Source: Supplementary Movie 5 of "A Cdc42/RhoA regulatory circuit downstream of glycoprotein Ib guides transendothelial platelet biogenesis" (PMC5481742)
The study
The authors test how the adhesion receptor GPIb and the small GTPases Cdc42 and RhoA affect where megakaryocytes (the large bone marrow cells that make platelets) sit in mouse marrow, and how they behave next to the marrow's blood vessels (sinusoids). Megakaryocytes normally extend long cytoplasmic protrusions called proplatelets into these vessels.

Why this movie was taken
It is one of several intravital two-photon recordings of the skull bone marrow of anaesthetised mice. The mice here lack RhoA in megakaryocytes and platelets only (RhoA fl/fl Pf4-cre). Green is an injected anti-GPIX antibody (Alexa Fluor 488), which labels megakaryocytes, proplatelets and platelets. Red is injected 2 MDa tetramethylrhodamine dextran, given to show the blood vessels. Single panel; the printed clock runs from 00:00 to 20:00 min over 241 frames, so about 5 s per frame. The scale bar has no printed length; it is 50 µm in the paper's matching figure, but this is not confirmed for the movie.

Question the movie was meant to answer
How do megakaryocytes without RhoA behave over time in living marrow, in shape and in position relative to the vessels?

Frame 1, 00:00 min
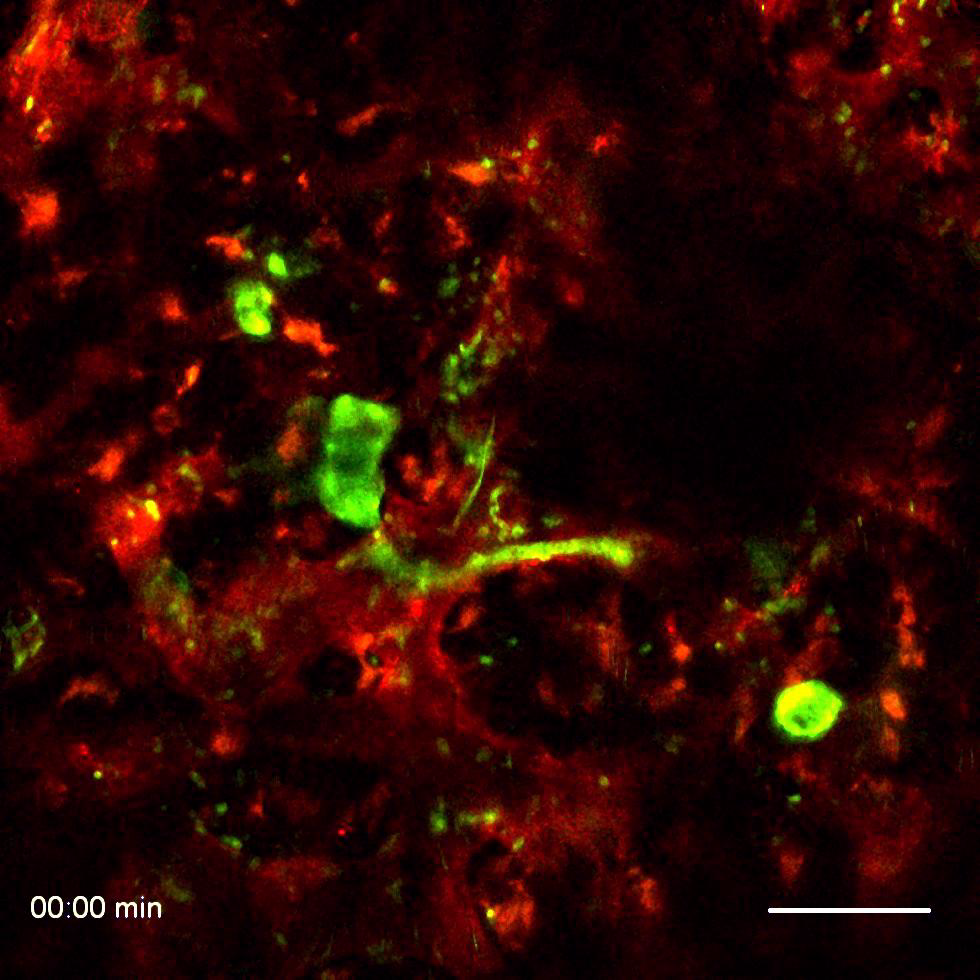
Megakaryocytes mature beside marrow sinusoids and push cytoplasm between or through the endothelial cells into the blood, where flow helps break it into platelets. The cell body usually stays outside the vessel. In culture, thin proplatelets elongate by microtubule sliding, but in mouse marrow most megakaryocytes enter sinusoids as protrusions thicker than 3 µm, without dense microtubule bundles (PMC6211653). RhoA, through ROCK and myosin II, was thought to restrain protrusion, yet cultured megakaryocytes lacking the gene did not form more proplatelets (PMC3720647). With RhoA missing only from this lineage, the movie asks whether megakaryocytes keep their shape and their place outside the vessel.

At the start, one large megakaryocyte, roughly 40 µm long if the bar is 50 µm, sits in the marrow space against a dextran-filled sinusoid. Anti-GPIX outlines a compact body with a dimmer middle, probably where the polyploid nucleus excludes label. Its lower end narrows at the vessel margin, and a GPIX-positive process 6 to 7 µm thick runs from there into a branch of the sinusoid for about 80 µm, so by thickness it is a large protrusion rather than a fine proplatelet. It is probably this cell's own and already in the lumen, though one optical plane cannot prove continuity or exclude a process lying along the wall. Thinner strands and small GPIX-positive bodies nearby are probably proplatelet fragments and platelets. A separate rounded megakaryocyte shows no protrusion in this plane. Bright dextran patches outside the vessels probably mark phagocytes that have taken it up.

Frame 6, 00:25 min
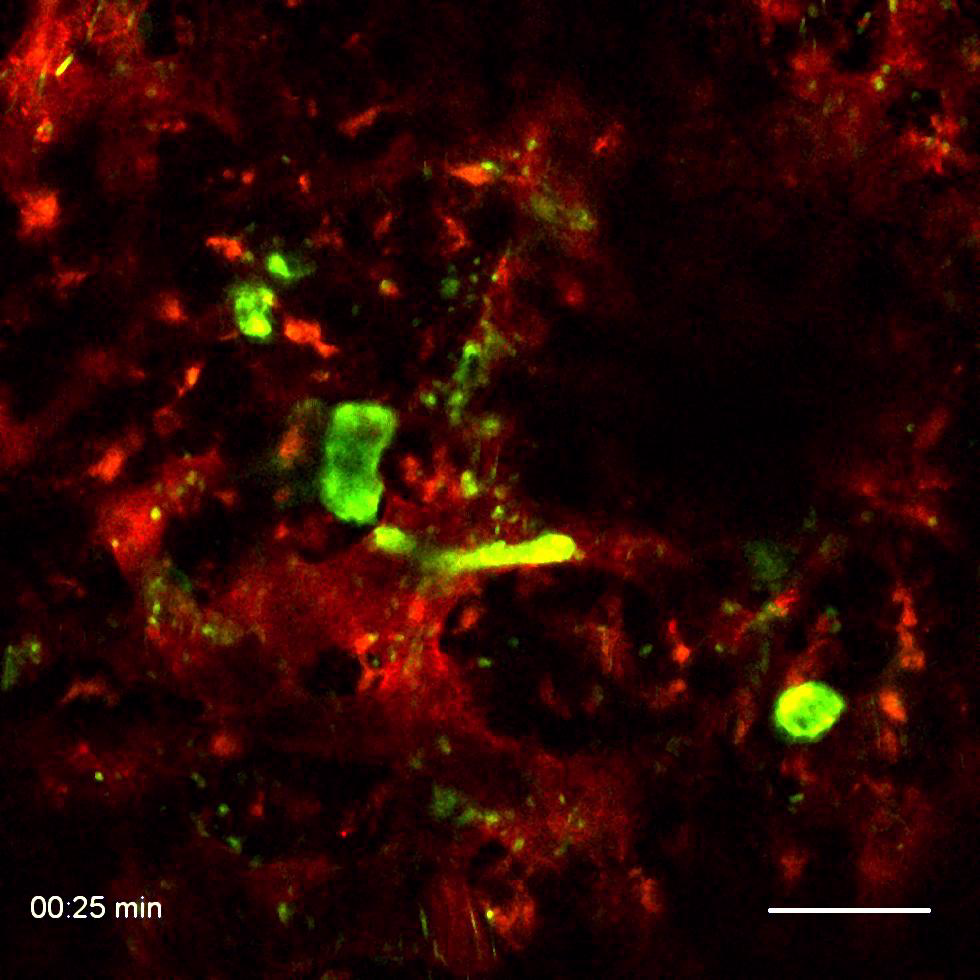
The intravascular process is shortening and thickening while its parent cell body stays put outside the sinusoid. Its free end barely moves for the first 10 s, then pulls back toward the cell, for a total of about 18 µm by 25 s (if the bar is 50 µm). The shaft widens and its GPIX signal brightens, as expected if the same membrane and cytoplasm are packed into less length, though some tilt or folding out of the plane could add to this. A rounded bulge also appears where the process meets the vessel margin.

This is too fast for growth or disassembly alone. It is probably elastic recoil as flow drag falls, or active shortening by microtubule sliding or RhoA-independent myosin. The mobile tip favours a process lying free in the lumen and held near the cell.

The fine strands noted earlier rearrange from frame to frame, so many are probably platelets or fragments moving in the blood.

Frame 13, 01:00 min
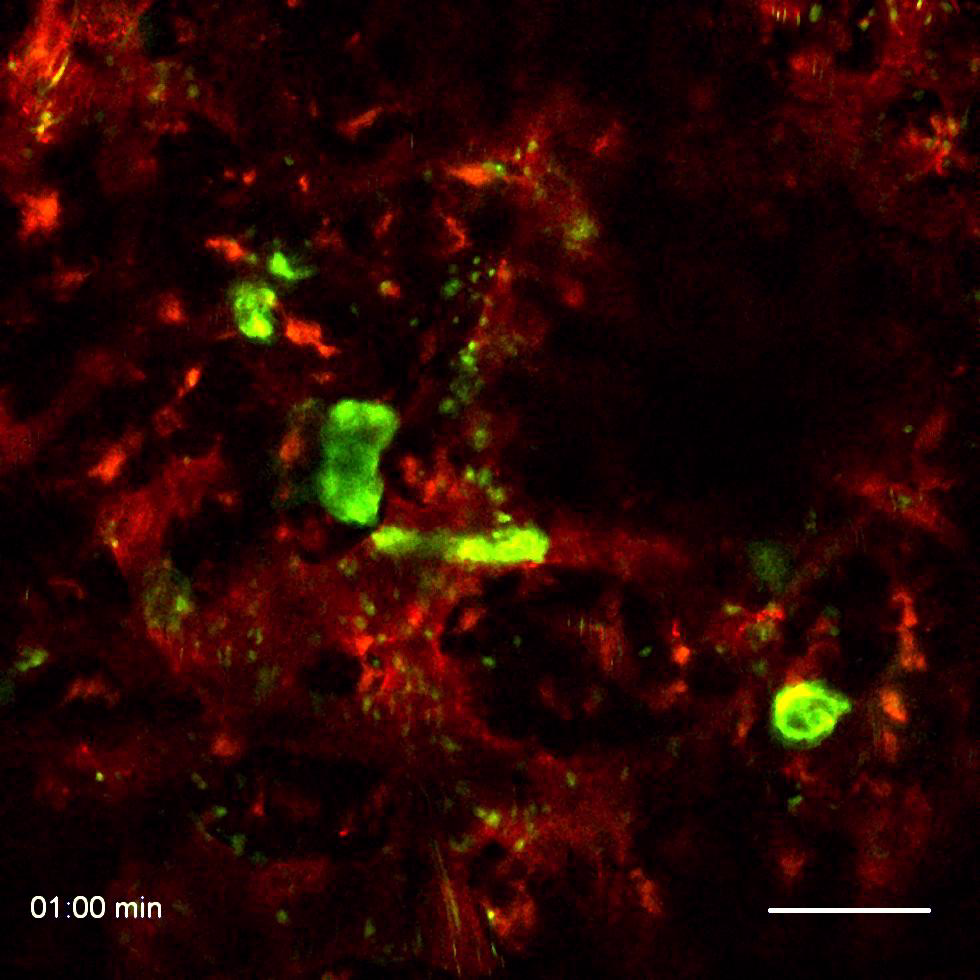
The process keeps shortening but slows and then stalls, while the cell body holds its place outside the sinusoid. The tip pulls back about 9 µm more (if the bar is 50 µm), nearly all by 00:50, then holds. Meanwhile the distal half becomes a short, thick club. The dim, sagging stretch between it and the bulge at the vessel margin straightens and fills in, which supports one continuous process anchored there, although some of this could be movement into the optical plane.

A recoil that decays this way fits a stretched, viscoelastic process relaxing toward a new balance with flow, although active shortening that stalls could look similar. More separate platelet-sized GPIX-positive bodies are resolved in the lumen beside it. They may mean slower local flow and less drag, but more platelets in the plane would look the same. No fragment visibly breaks off the process, so cytoplasm is probably being packed distally rather than shed.

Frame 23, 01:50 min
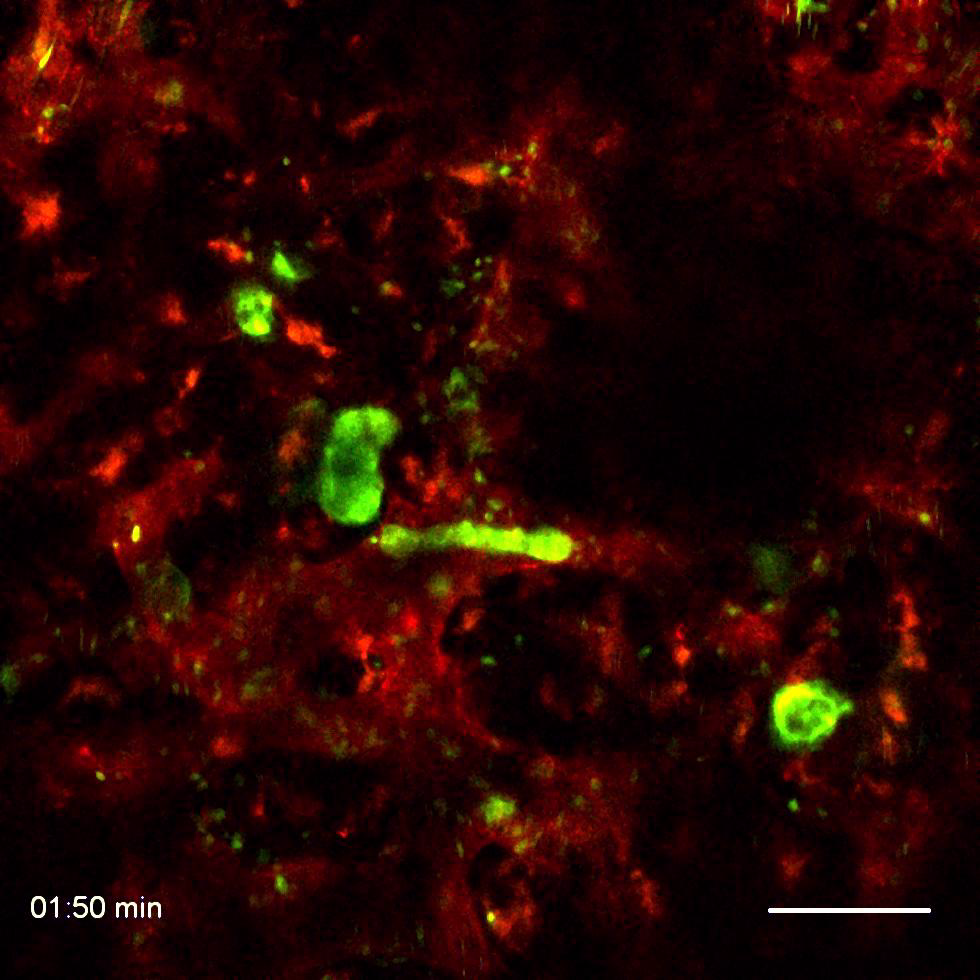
The process has switched from recoil to lengthening, so the earlier stall was a pause, not an end state. Its tip creeps out and back by about 3 µm (if the bar is 50 µm), returning to its starting point by 01:25 to 01:35, then advances about 8 µm by 01:50. That final stretch is roughly 0.5 µm per second, far faster than the micrometres-per-minute microtubule-driven elongation reported in culture. Rising flow drag probably pulls out a compliant shaft, which weakens the idea of a one-way contraction.

The distal club spreads into a longer shaft with swellings and a rounded tip, as redistribution of packed cytoplasm would produce. No piece visibly detaches.

At the root, the bulge ends in a tiny GPIX-positive point, and the cell body's facing end looks rounder. The connection may be thinning to a narrow neck. However, the body's altered outline and clearer dim centre could reflect a small focal shift, so separation is not established. The body remains outside the vessel.

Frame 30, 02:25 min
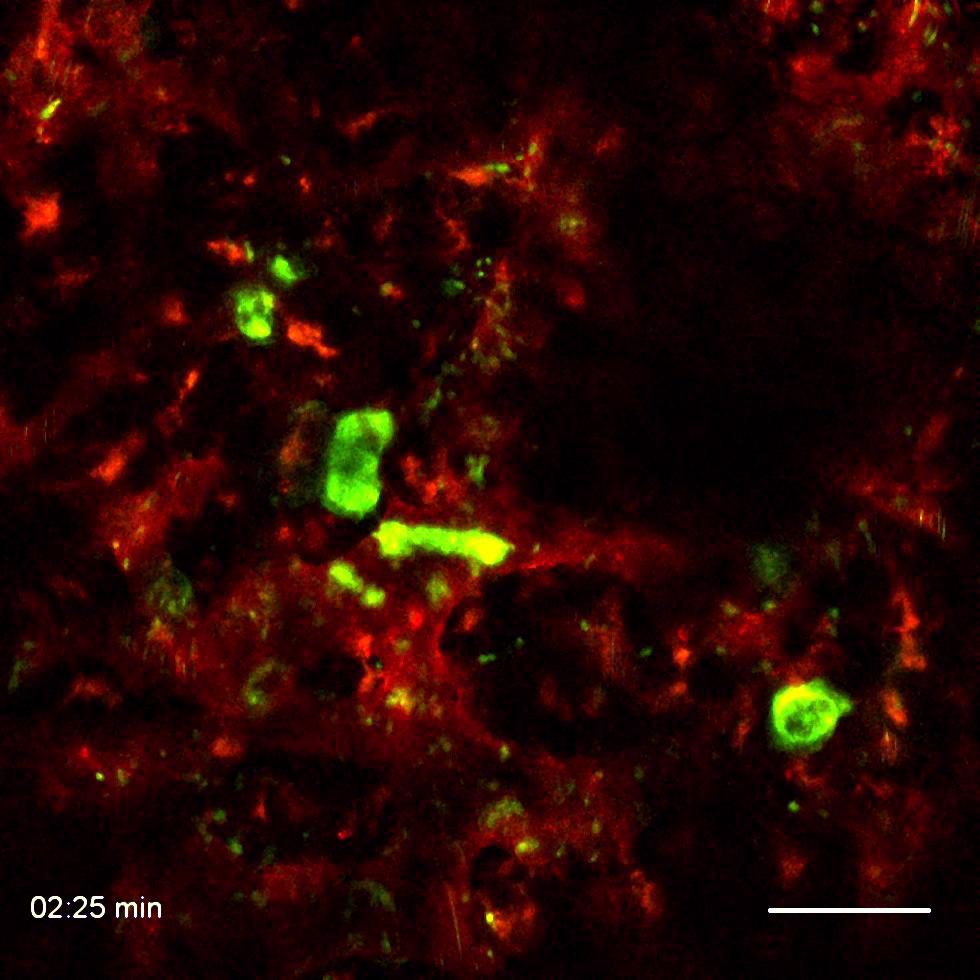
The process recoils a second time, so it is cycling between stretch and shortening rather than growing steadily. The tip gains another 2 to 3 µm by 02:00 (if the bar is 50 µm) and holds until 02:10. It then pulls back about 20 µm by 02:25, half of it in the first 5 s, before slowing. A sudden fall in flow drag on an elastic shaft probably explains this, though an active contraction without RhoA remains possible. The shaft thickens and its GPIX signal brightens, again as if cytoplasm were packed into less length.

The root bulge stays put, so something still tethers it at the vessel margin. However, the gap to the cell body widens slightly, with no GPIX bridge in this plane, so continuity remains unproven.

As the recoil begins, a two-lobed GPIX-positive body, nearly 20 µm long, emerges in the lumen near the root and lingers. It is probably a proplatelet fragment or a second protrusion entering the plane; I see no detachment from the main process.

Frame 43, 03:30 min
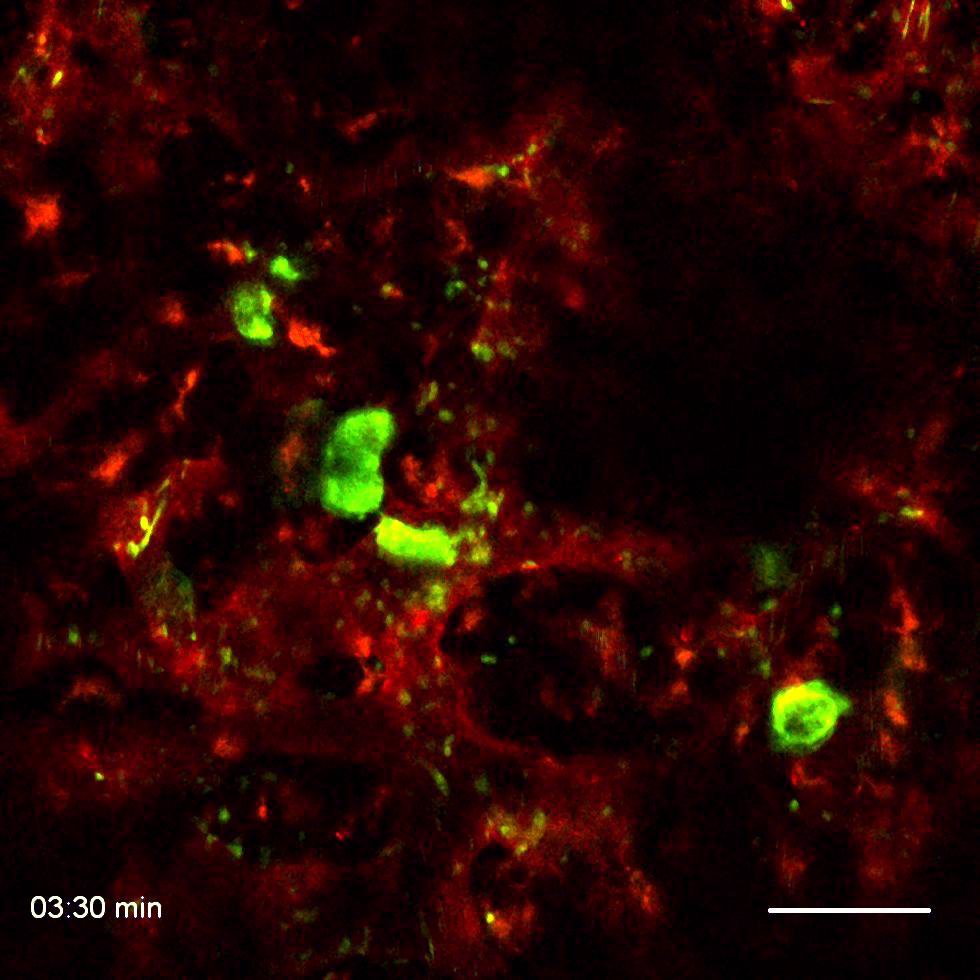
The process keeps shortening, and its cytoplasm is packing into a stout club with the root still held at the vessel margin. Its tip pulls back about 16 µm in all (if the bar is 50 µm): about 8 µm in the first 20 s, then more slowly. The shaft widens by roughly half. The slowing retraction fits elastic recoil under reduced drag, although active contraction remains possible without RhoA.

The pointed root now almost touches the cell body, which supports a narrow connection, though the body's curved outline could again reflect focus.

The two-lobed body breaks up into dim, small GPIX-positive bodies by 03:00, so it was probably a loose platelet cluster or a fragment dividing, unless it left the plane. Discrete platelet-sized bodies then gather around the tip, consistent with slow local flow. At 03:20 to 03:25 the tip tapers into a lumpy tail reaching about 5 µm farther, and by 03:30 that tail is a group of rounded bodies beside a blunt tip. The tip's apparent step back is therefore partly the loss of this tail. It could be a little cytoplasm shed from the tip, but separate platelets were already arriving from 03:05, so a cluster that touched and parted is at least as likely.

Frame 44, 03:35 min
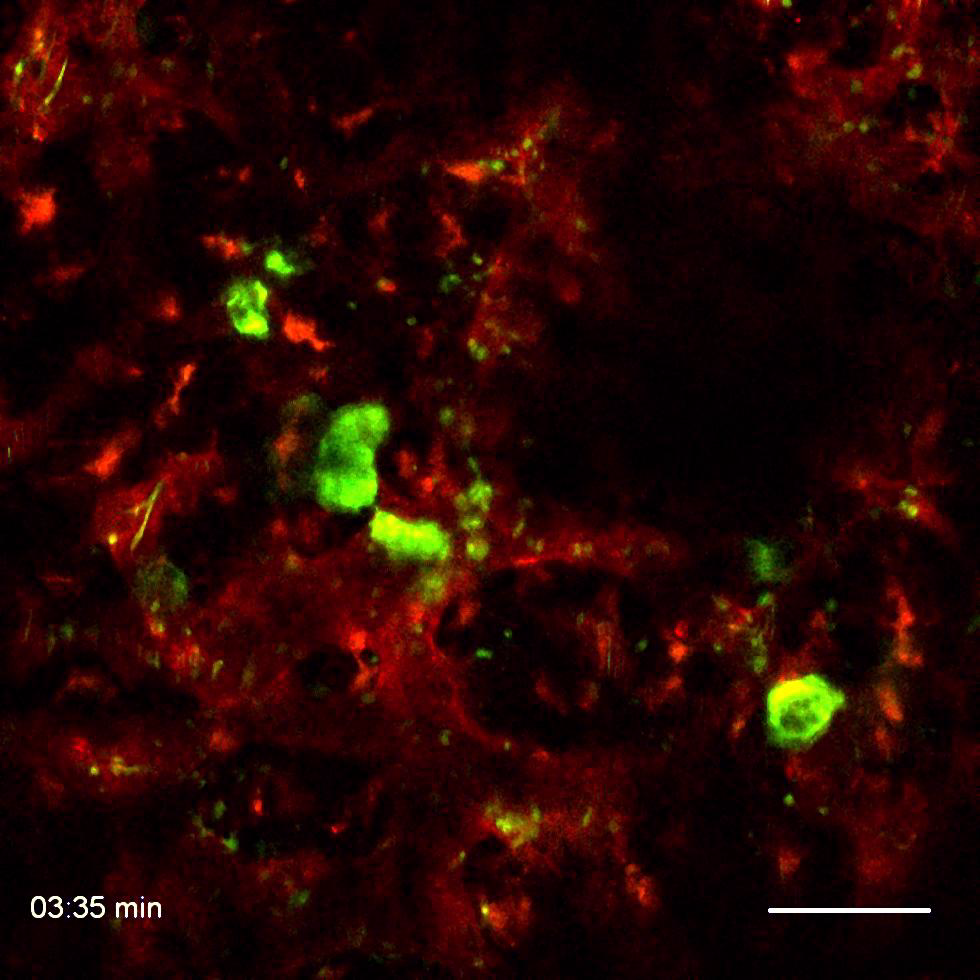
The process has stopped shortening and holds as a stout club about 24 µm long (if the bar is 50 µm), so recoil and load are probably near balance again. Root, tip and cell body all shift by the same 2 µm or so as the surrounding marrow, which is tissue movement, not migration or retraction. The fine GPIX-positive point at the root still reaches the edge of the cell body. This favours a surviving narrow neck, and the body remains outside the sinusoid.

Beyond the tip, the branched GPIX-positive material now resolves into a row of rounded bodies, each roughly 5 µm across. They could be preplatelets, small platelet clusters or beads of a proplatelet fragment. The nearest of them lay against the tip at 03:25, so shedding from this process is possible, but platelets gathering there would look the same. Fewer discrete platelets are visible in the lumen, perhaps because faster flow is clearing them. A small focal shift could also explain this, because nearby GPIX-positive cells change their internal detail too.

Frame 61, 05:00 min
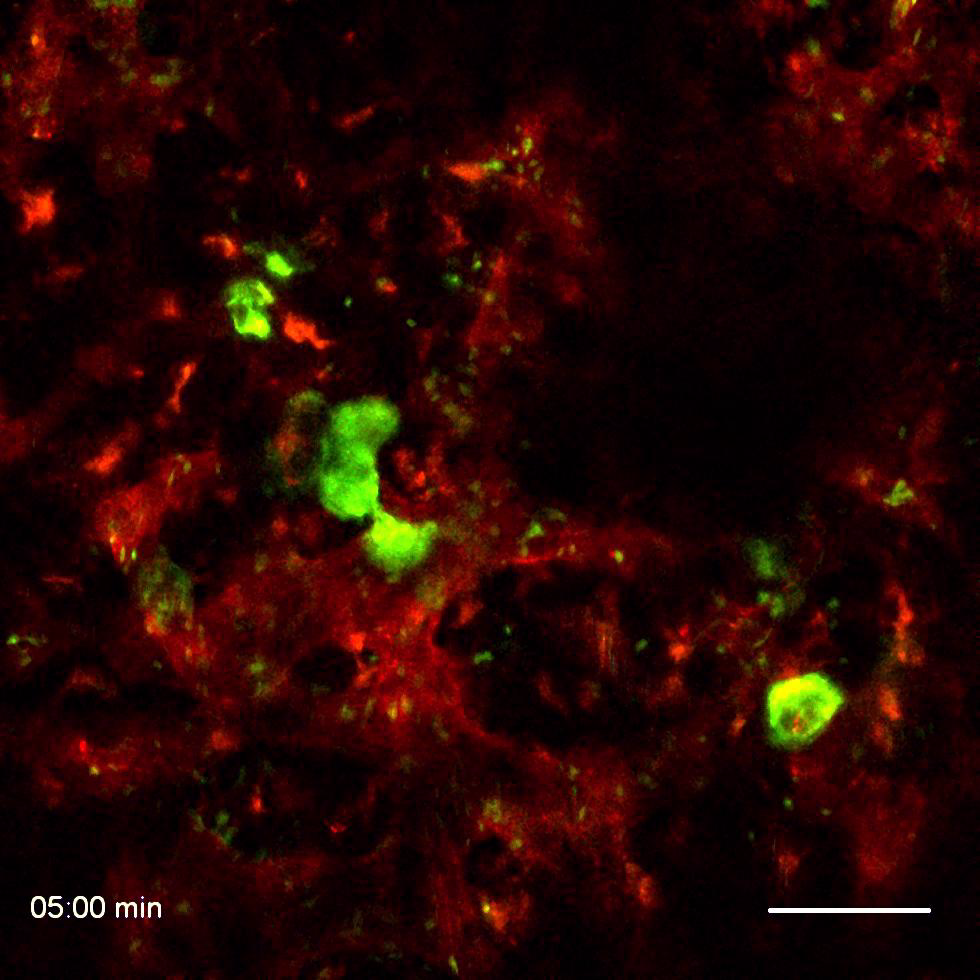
The process collapses further into a rounded mass, and its link to the megakaryocyte outside the sinusoid now becomes visible. The club shortens slowly, from about 24 to 20 µm (if the bar is 50 µm), and broadens by about a third. This slow change suggests viscous relaxation under low drag, with membrane and cortical tension rounding up the cytoplasm, although active contraction without RhoA remains possible.

A short GPIX-positive neck bridges the club and the cell body by about 04:15, brightens until about 04:35, and then holds. This strongly favours one continuous cell, so the earlier gap was probably a thin or out-of-plane neck. A focal shift, suggested by altered detail in the body and its neighbours, may have exposed it, so true thickening is unproven.

The row of bodies beyond the tip loosens and is gone by about 04:20, so they were probably loose platelets or preplatelets carried away. In a neighbouring vessel, long GPIX-positive streaks and compact bodies alternate from one frame to the next, so platelets keep moving there without a clear change in flow. I see no piece leave the club.

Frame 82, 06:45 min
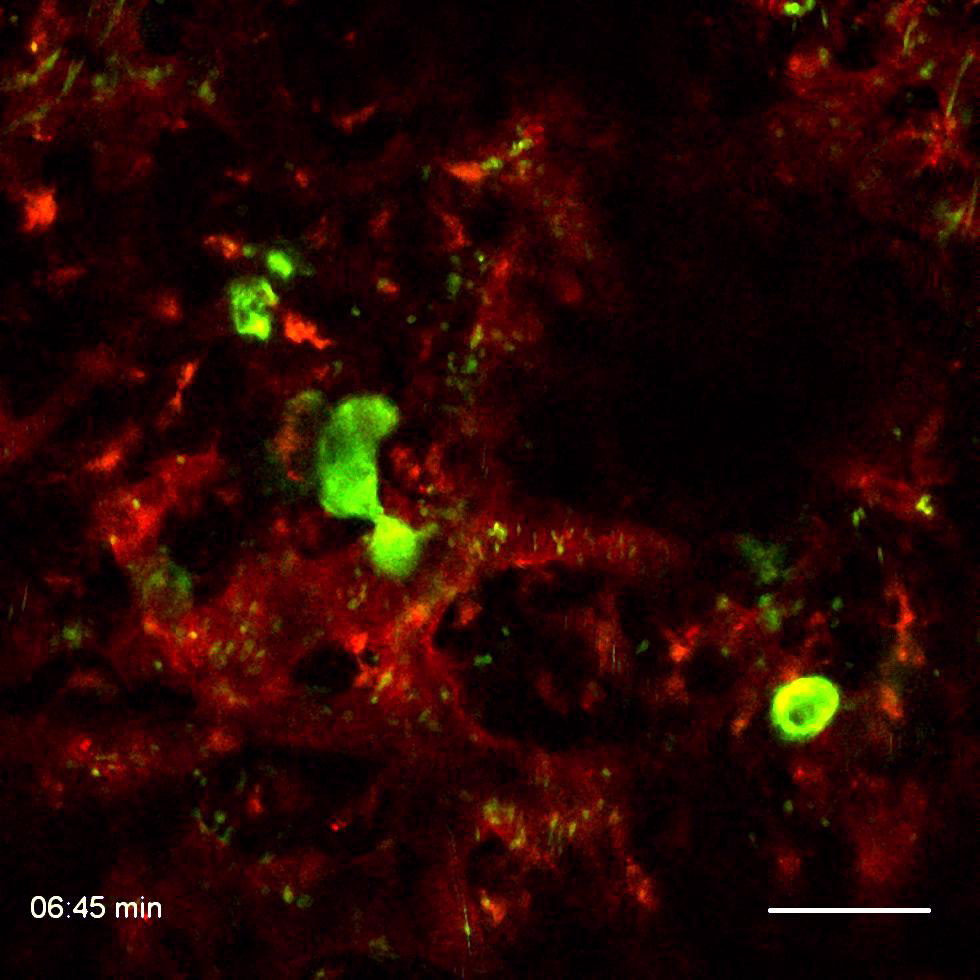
The intravascular process finishes collapsing into a compact ball, still joined by a short, narrow neck to the megakaryocyte outside the sinusoid. The GPIX-positive bridge is present throughout, strengthening the case for one continuous cell. The club shortens along the vessel from about 20 to 17 µm (if the bar is 50 µm) while filling out across it, and the area of its section falls little. Surface or cortical tension is therefore probably rounding the same cytoplasm, with no clear sign that much of it returns to the body. A focal shift could contribute, because the separate rounded megakaryocyte also becomes a cleaner ring.

As the club's broad shoulder recedes, a thin side spike remains from about 06:10, perhaps a retraction fibre, a fine new protrusion or an adherent platelet.

More platelets appear in the lumen, and from about 06:00 short, spaced GPIX streaks become common in the branch where the long shaft lay earlier, showing platelets moving there. The ball does not re-extend, so falling flow alone explains the collapse less well, although it may lie in slow or sheltered flow. I see no fragment detach.

